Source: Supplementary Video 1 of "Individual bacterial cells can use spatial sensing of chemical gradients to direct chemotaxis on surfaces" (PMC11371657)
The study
The authors use microfluidics, cell tracking and a fluorescent reporter to study how surface-attached Pseudomonas aeruginosa, which move by pulling themselves along with type IV pili (twitching), sense chemical gradients.

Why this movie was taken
It is one of 16 fields of view from experiments in which cells attached in a Y-shaped microfluidic channel meet a succinate gradient (0 to 2 mM, in tryptone broth) whose direction is switched by 180°. Succinate is a known attractant. Cells lack functional native PilT and express PilT-YFP, a fusion to the pilus retraction motor (white/grey, epifluorescence, 63x). False-colour blue is a dye marking medium WITHOUT succinate; the bottom arrow points towards increasing succinate. Flow runs from top to bottom. Analysis concentrates on cells that are not moving. Fluorescence images were taken about every 2.5 min; the printed clock runs from 0.0 to 82.5 min. The movie includes a pause, and authors' labels may appear on some cells. Scale bar 10 µm.

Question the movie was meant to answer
Does the distribution of PilT-YFP inside stationary cells change after the gradient is switched, and does any change relate to the gradient's direction?

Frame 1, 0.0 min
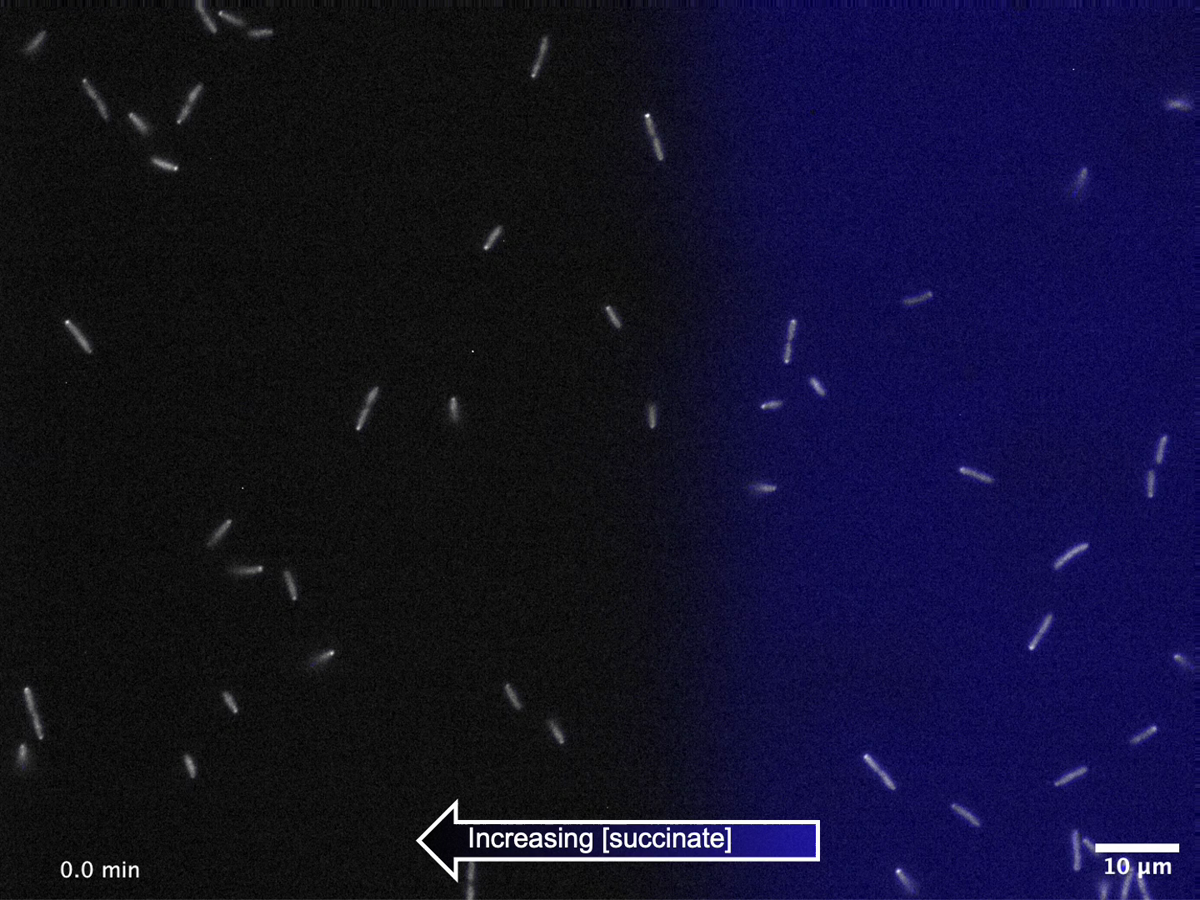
These are *Pseudomonas aeruginosa* cells attached to the surface of a flow channel, scattered across a gradient of succinate. They twitch by extending type IV pili from a pole, letting the tips attach, and reeling them in. From other work, PilB powers extension and PilT, an ATPase hexamer at the pilus base, powers rapid retraction. Here PilT-YFP replaces functional native PilT, so its signal shows where the retraction motor gathers, though not whether a pilus is pulling. A polar spot is probably motor docked at pilus machines, and the diffuse signal a cytoplasmic pool that could be redistributed.

The experiment asks whether a stationary cell moves motor between its poles when the gradient reverses, which would suggest it compares succinate along its own length.

For now succinate rises away from the dyed stream, and diffusion between the streams confines the steep gradient to a band near their boundary; cells farther out probably sense a shallower one. Most cells show diffuse PilT-YFP with a spot at one pole or both, often unequal, and orientations vary with no obvious common bias toward succinate. Some cells blur at one end, probably because they tilt off the surface, so weak signal there need not mean missing motor. One frame cannot show which cells are stationary.

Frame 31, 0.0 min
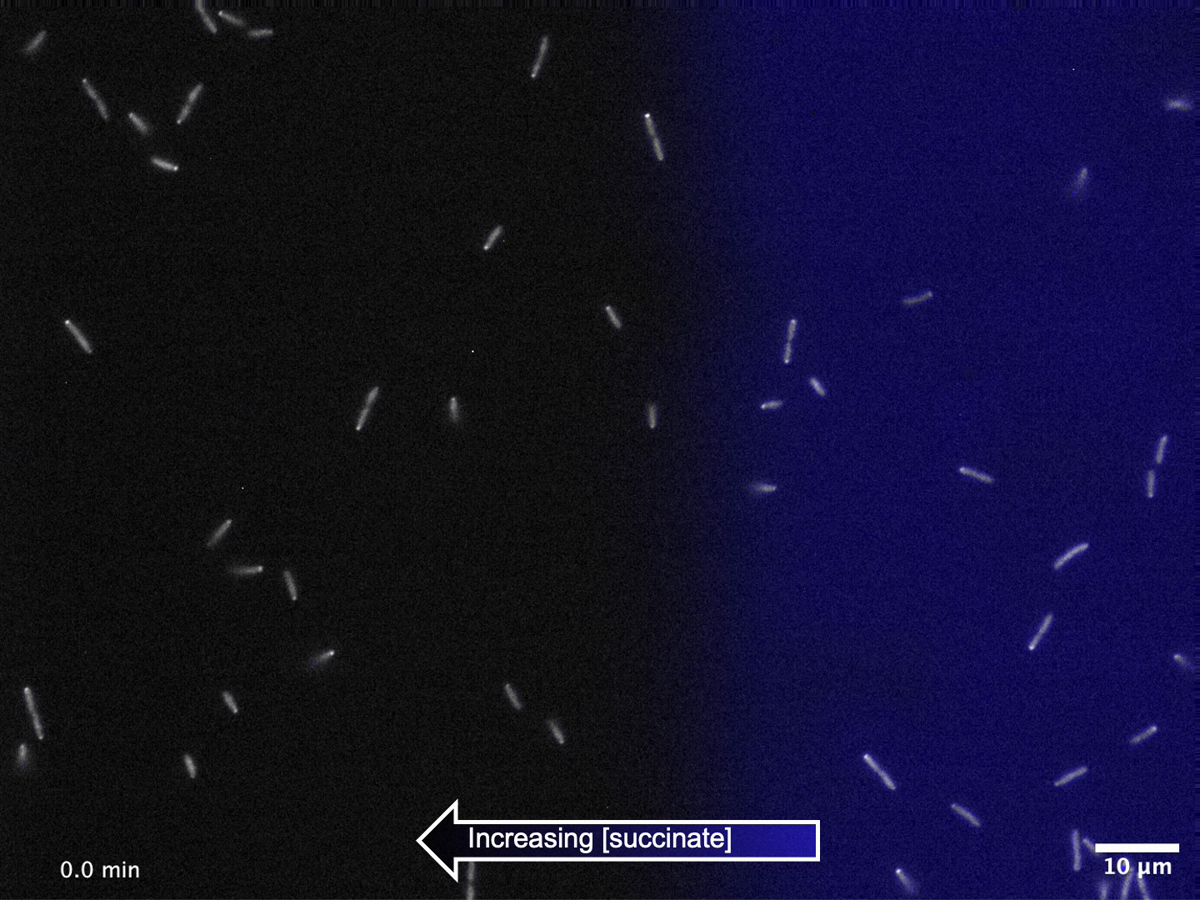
The cells have had no time to do anything: the clock still reads 0.0 min and the movie is holding on the same moment. Every cell keeps its position and its PilT-YFP pattern, and the dye boundary has not moved. This stillness therefore says nothing about which cells are stationary, or about how stable PilT is at a pole.

The held image does serve as the starting point for each cell, with succinate still rising away from the dyed stream. Several cells begin with clearly unequal poles, such as the long one just on the succinate side of the boundary, whose upstream pole carries the brighter spot. Because that cell lies mostly along the flow, its two poles probably sense only slightly different succinate levels. Cells lying across the boundary should offer a clearer test of whether motor shifts when the gradient reverses.

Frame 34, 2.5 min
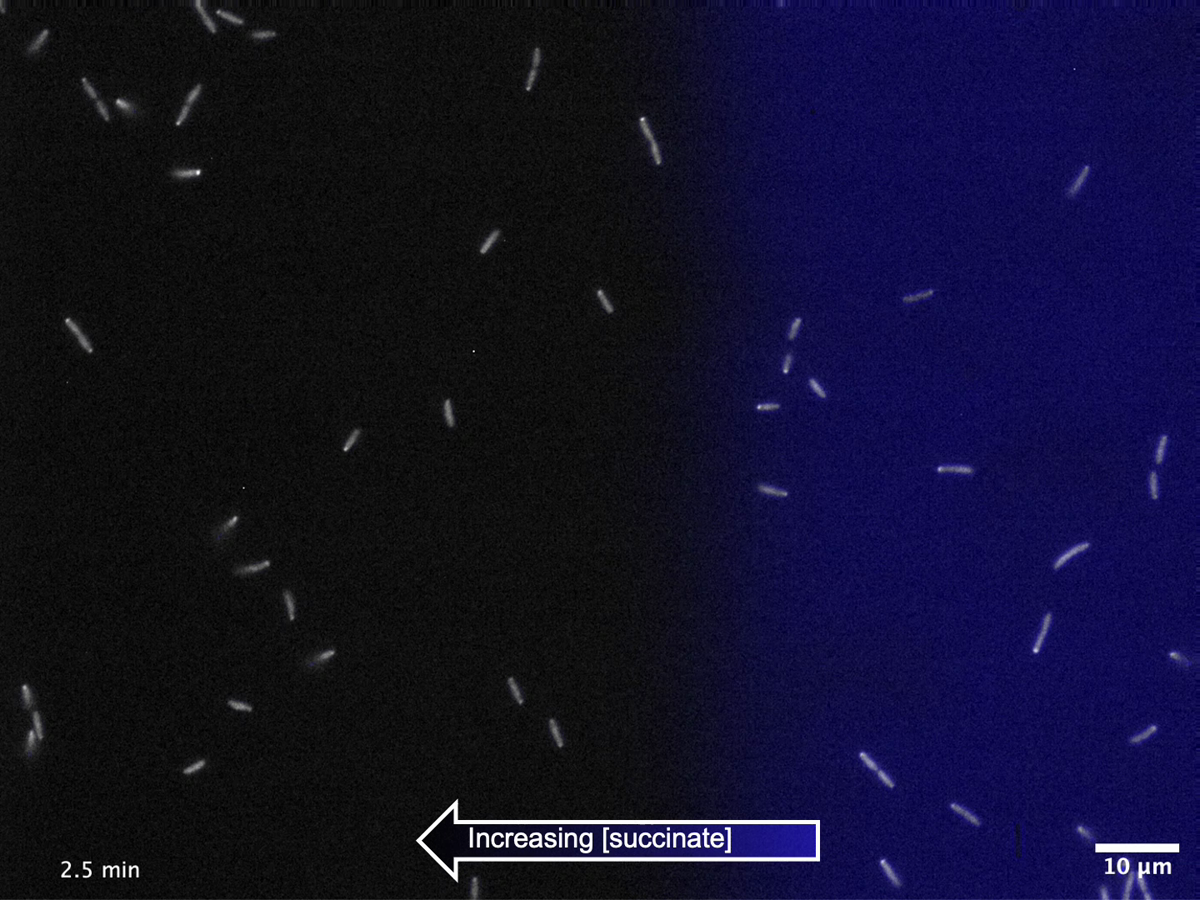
The cells are growing, dividing and shifting on the surface while the gradient stays as it was. Just inside the dyed stream, a long cell has split into two daughters with a clear gap. Their PilT-YFP spots sit at the outer, old poles, so the new poles have probably not yet gathered much motor. The long cell highlighted earlier now kinks at mid-length and is probably also dividing, so its two ends may soon belong to different cells and it is a poor test of a single cell's polarity.

Other cells pivot, and some formerly tilted ones now lie flat. A few vanish, including one near the boundary and half of a dividing cell, probably carried off by flow, though twitching away is possible.

A long cell far out on the succinate side has not moved, yet its upstream pole falls from about twice to 1.3 times as bright as its downstream pole. A slight tilt could contribute, but it suggests that motor at a pole can change within minutes without a gradient switch, a baseline any later response must exceed.

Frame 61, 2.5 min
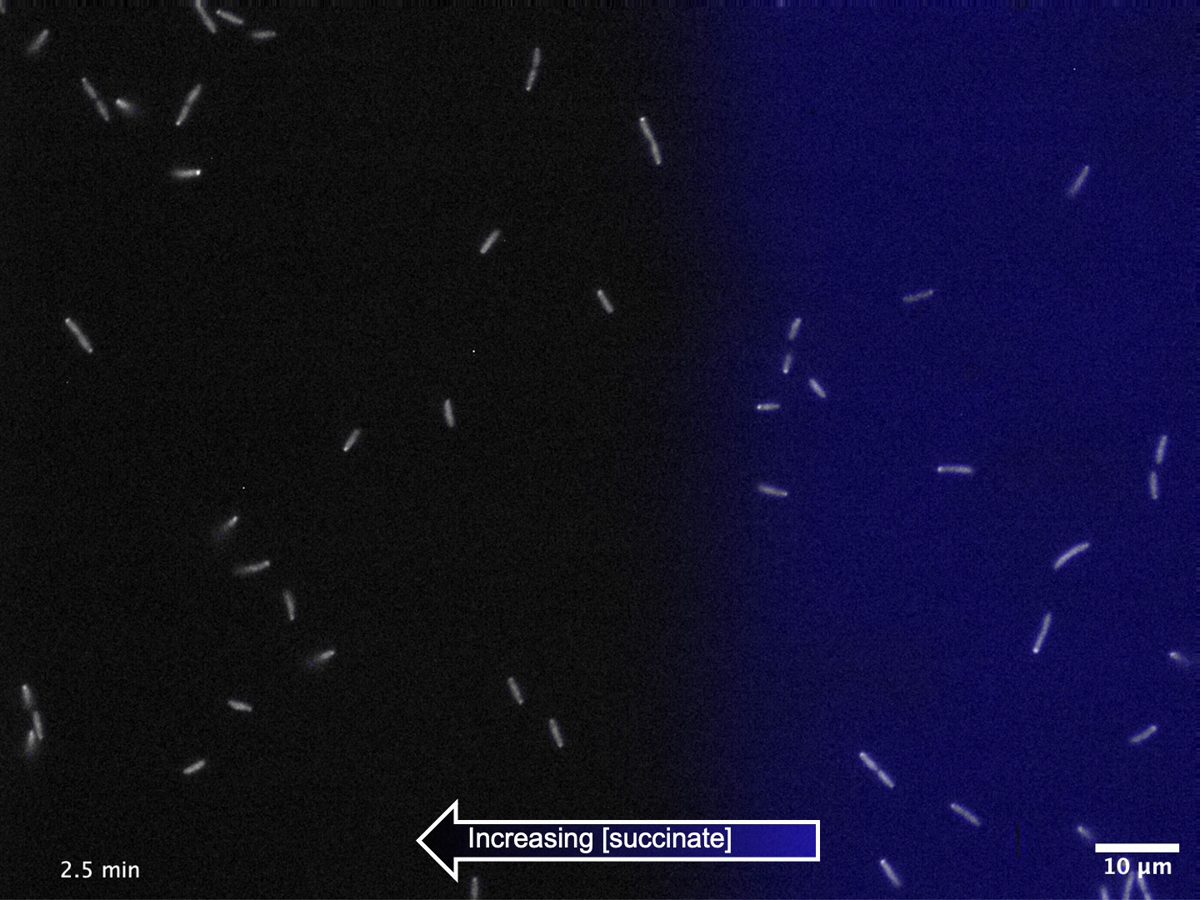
The cells have not advanced in time: the clock still reads 2.5 min, and every cell keeps its position and PilT-YFP pattern while succinate still rises away from the dyed stream. As at 0.0 min, this stillness says nothing about how stably PilT stays at a pole.

The held moment does show the starting polarity of the most informative cells, those lying along the gradient, whose two poles should sense the largest difference in succinate. In the dyed stream, one such cell near the boundary and another farther in carry their brighter spot at the succinate-facing pole. A neighbour near the boundary has its spot at the opposite pole, as does a cell far out on the succinate side, though that one's other end is blurred, probably by tilt. So these few cells show no shared bias before the switch, and each must serve as its own control when the gradient reverses.

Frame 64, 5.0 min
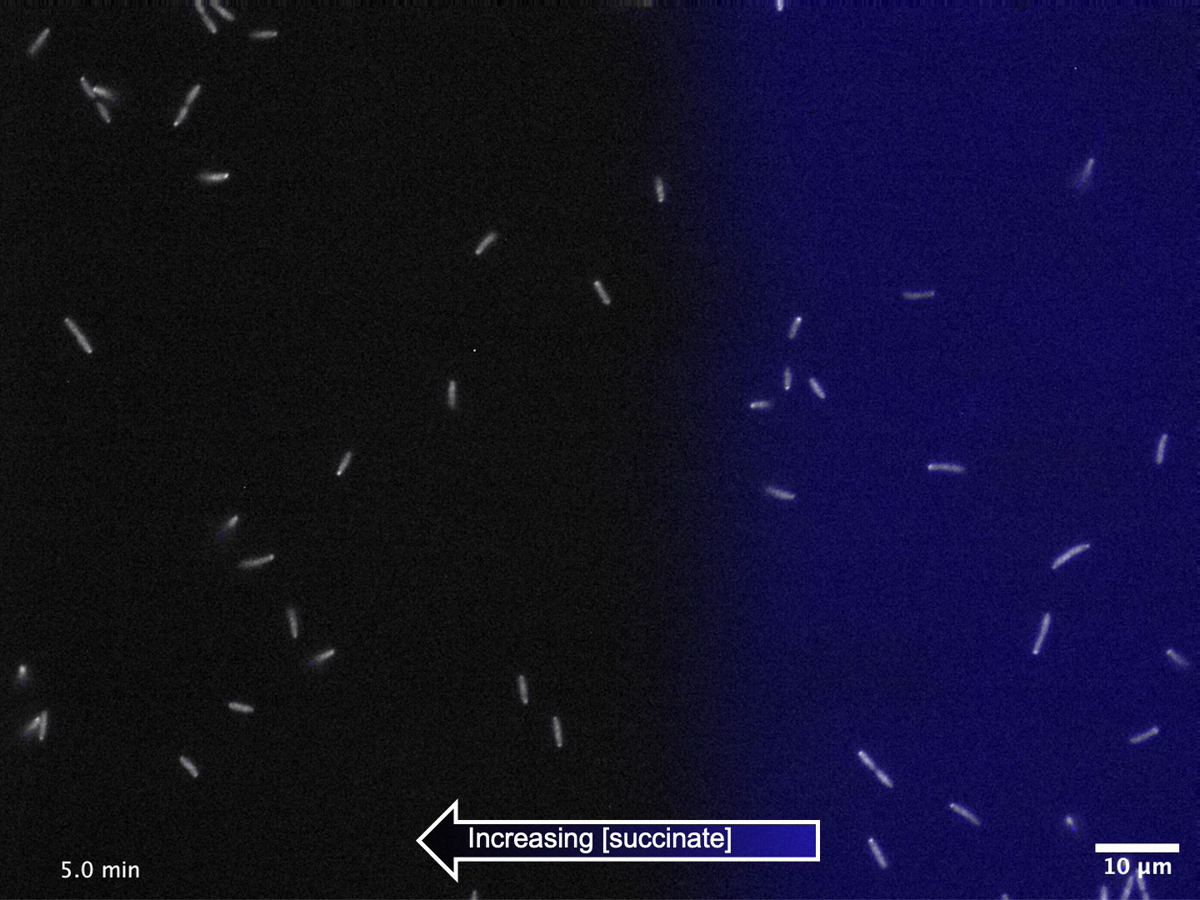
The cells are still crawling and dividing under the original gradient, so this interval adds to the pre-switch baseline. Several move about 1–3 µm with their PilT-rich pole in front. Near the boundary, one cell advances toward succinate led by its bright pole, while its neighbour backs away led by its own. Farther into the succinate side, another cell also moves down the gradient bright pole first. Motor-rich poles may be pulling these cells, but they are not yet agreeing on a direction. One cell shifts upstream, which flow alone would not do, so pili probably pull it.

The long kinked cell is gone, and a rod about half its length lies slightly downstream, consistent with the suspected division and loss of one daughter. In the dyed stream, one of a close pair has also disappeared.

Other cells barely move and keep much the same polar pattern. The long cell far out on the succinate side does not: still in place, it is now about a third brighter at its downstream pole, so the brighter end has swapped in 5 min. With succinate unchanged, this looks like spontaneous exchange of motor between poles, although a small change in tilt could add to it.

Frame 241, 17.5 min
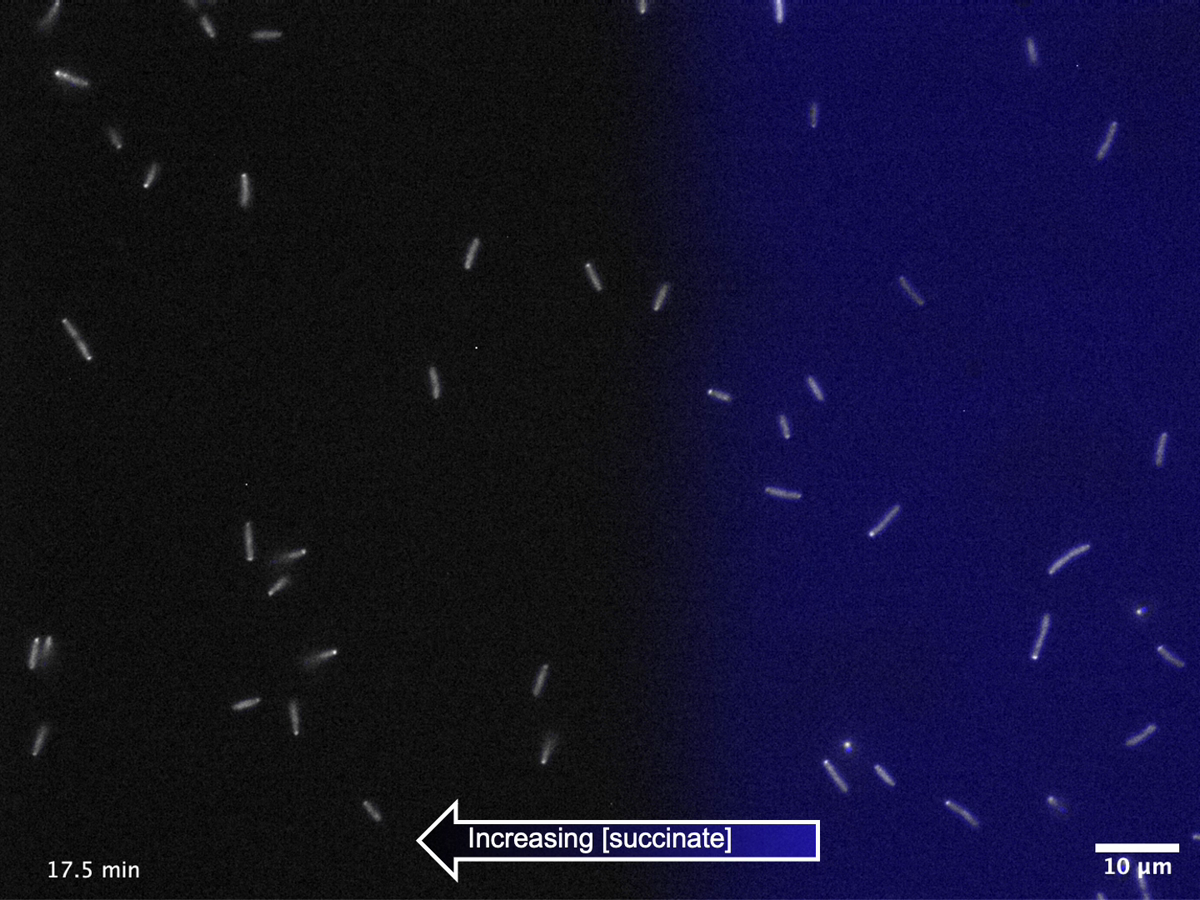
The motile cells keep twitching with a PilT-rich pole in front while succinate still rises away from the dyed stream. Near the boundary, the cell already advancing toward succinate goes about 5 µm farther, bright pole leading. Deeper in the dyed stream, another cell pivots and travels roughly 10 µm diagonally, downstream as well as toward succinate, behind its bright pole. A third climbs about 10 µm upstream and toward succinate, so its pili are probably pulling against the flow. On the succinate side, however, a bright-pole-led cell moves down the gradient. Together they link PilT to the leading pole more clearly than to succinate; downstream movers could be helped by flow.

The divided pair in the dyed stream separates: one daughter lies flat while the other apparently stands on end, compressing its signal into a bright spot that is not reliable PilT enrichment.

Several cells scarcely move. One just inside the dyed stream lies along the gradient with both poles now visible, making it a useful stationary control before the reversal.

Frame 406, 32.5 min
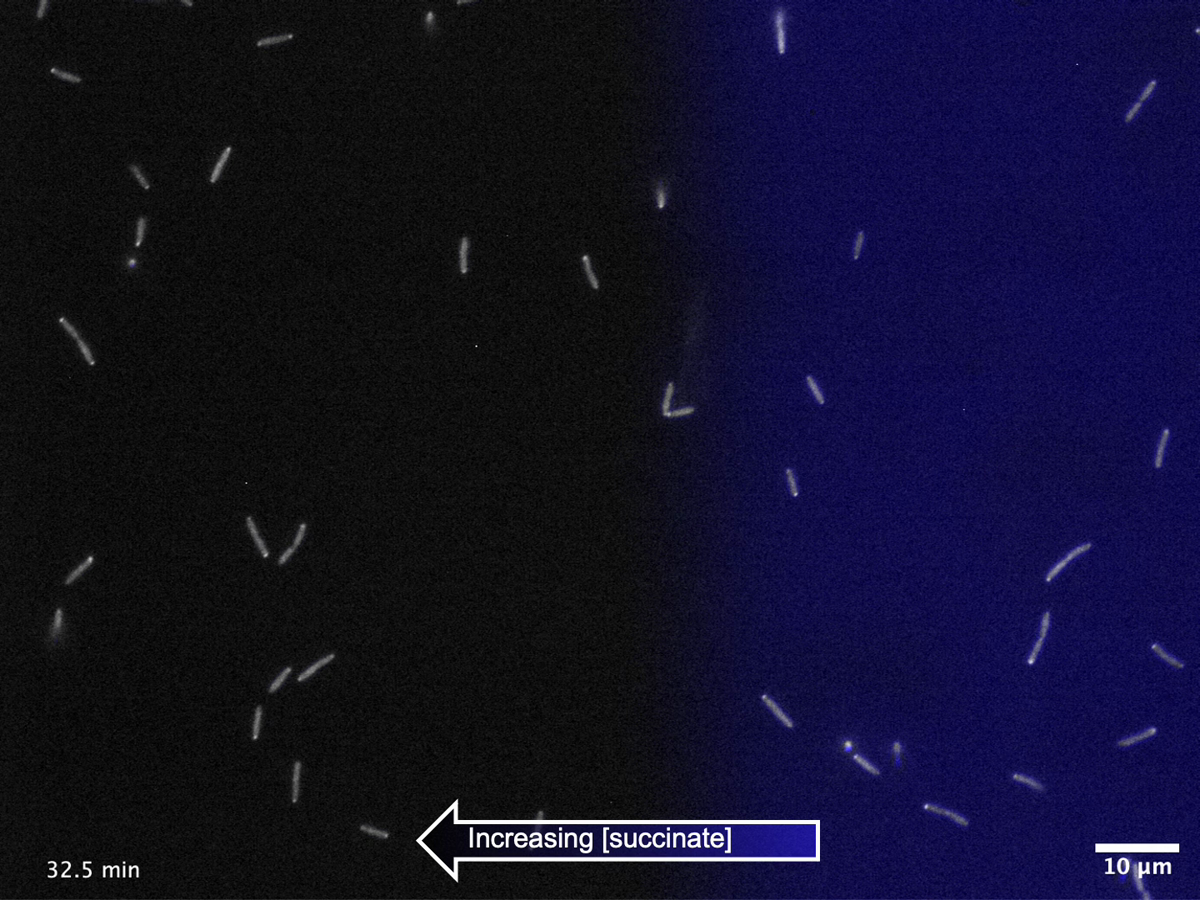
The cells keep twitching, growing and detaching under the unchanged gradient. The clearest climber, a rod in the dyed stream, hauls itself about 10 µm upstream and toward succinate with its PilT-rich pole leading; flow cannot explain that, so pili are probably pulling. At the boundary, the cell tracked earlier continues about 5 µm toward succinate, spot in front, until it meets one that has crept roughly 12 µm downstream, also bright pole first. Others drift downstream too, so direction remains mixed.

One long cell stands on end, lies down at a new angle, then vanishes, probably detaching. The cell along the gradient that I proposed as a control stays until about 25 min, then also disappears.

On the far-succinate side, a tilted cell settles flat and its poles look far less unequal, supporting tilt as the cause of its earlier asymmetry. Several stationary rods in the dyed stream barely move, and one keeps its brighter downstream pole throughout, suggesting polar PilT can stay put for 15 min without a switch.

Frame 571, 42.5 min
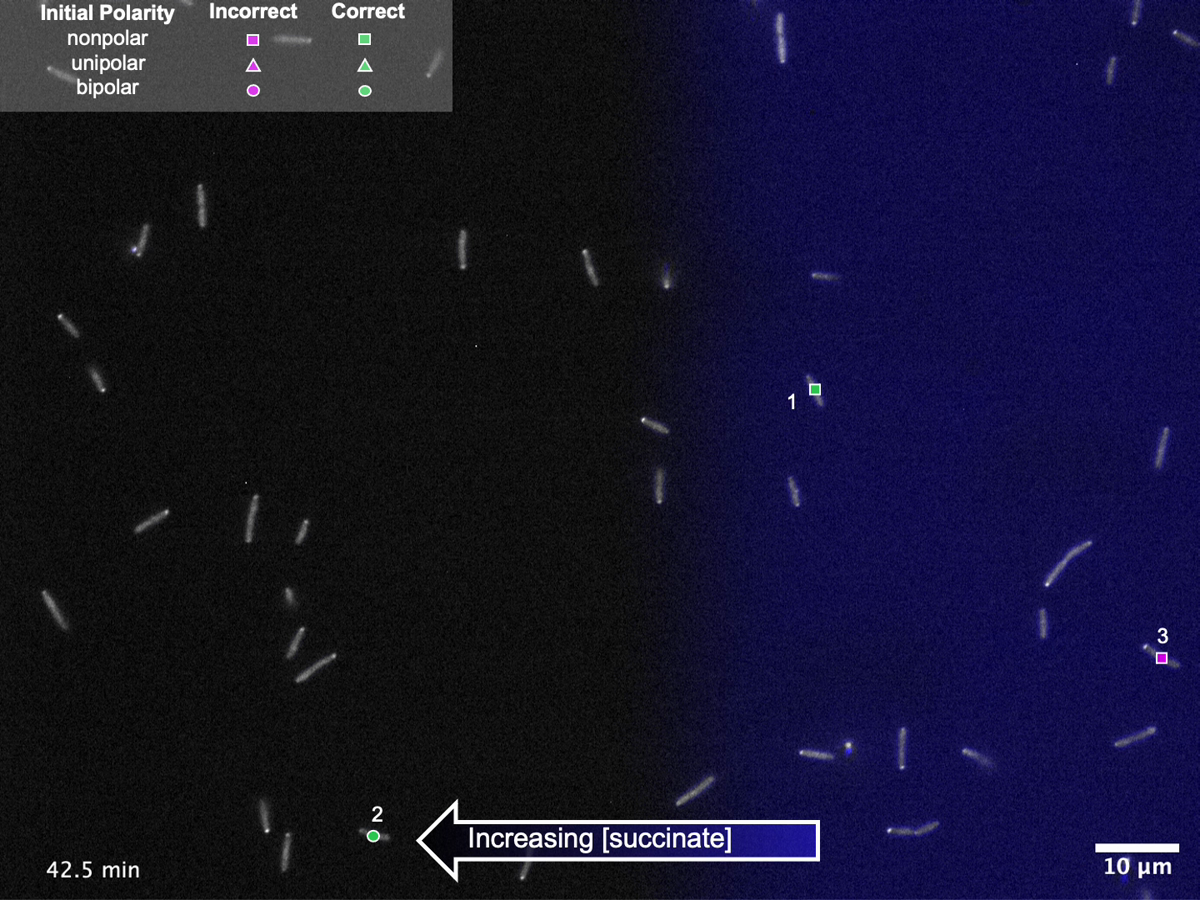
The cells are still under the original gradient, and the authors now mark three as subjects: 1 and 3, which they call nonpolar, and 2, called bipolar. All three have scarcely moved since 32.5 min, so any later PilT shift is unlikely to reflect twitching. "Correct" and "incorrect" presumably report their response after the reversal, which has not yet appeared. Cells 1 and 2 have nearly equal poles. Cell 3 does not look nonpolar here: at 40 min its succinate-facing end is about twice as bright as the other, so the authors' threshold or measure must differ.

Far out on the succinate side, the long cell whose poles fluctuated divides between 40 and 42.5 min. Each daughter keeps PilT-YFP at its outer, old pole, while the new poles look dim, supporting inherited polarity. The rod with the persistent downstream spot also divides, and its downstream daughter is gone by 40 min.

At the boundary, the touching pair separates: one cell moves about 3 µm toward succinate behind its bright pole, the other about 10 µm downstream. The former upstream climber turns and goes about 14 µm downstream and toward succinate, bright pole leading. In undyed medium, one rod instead crawls steadily down the gradient and upstream, about 11 µm.

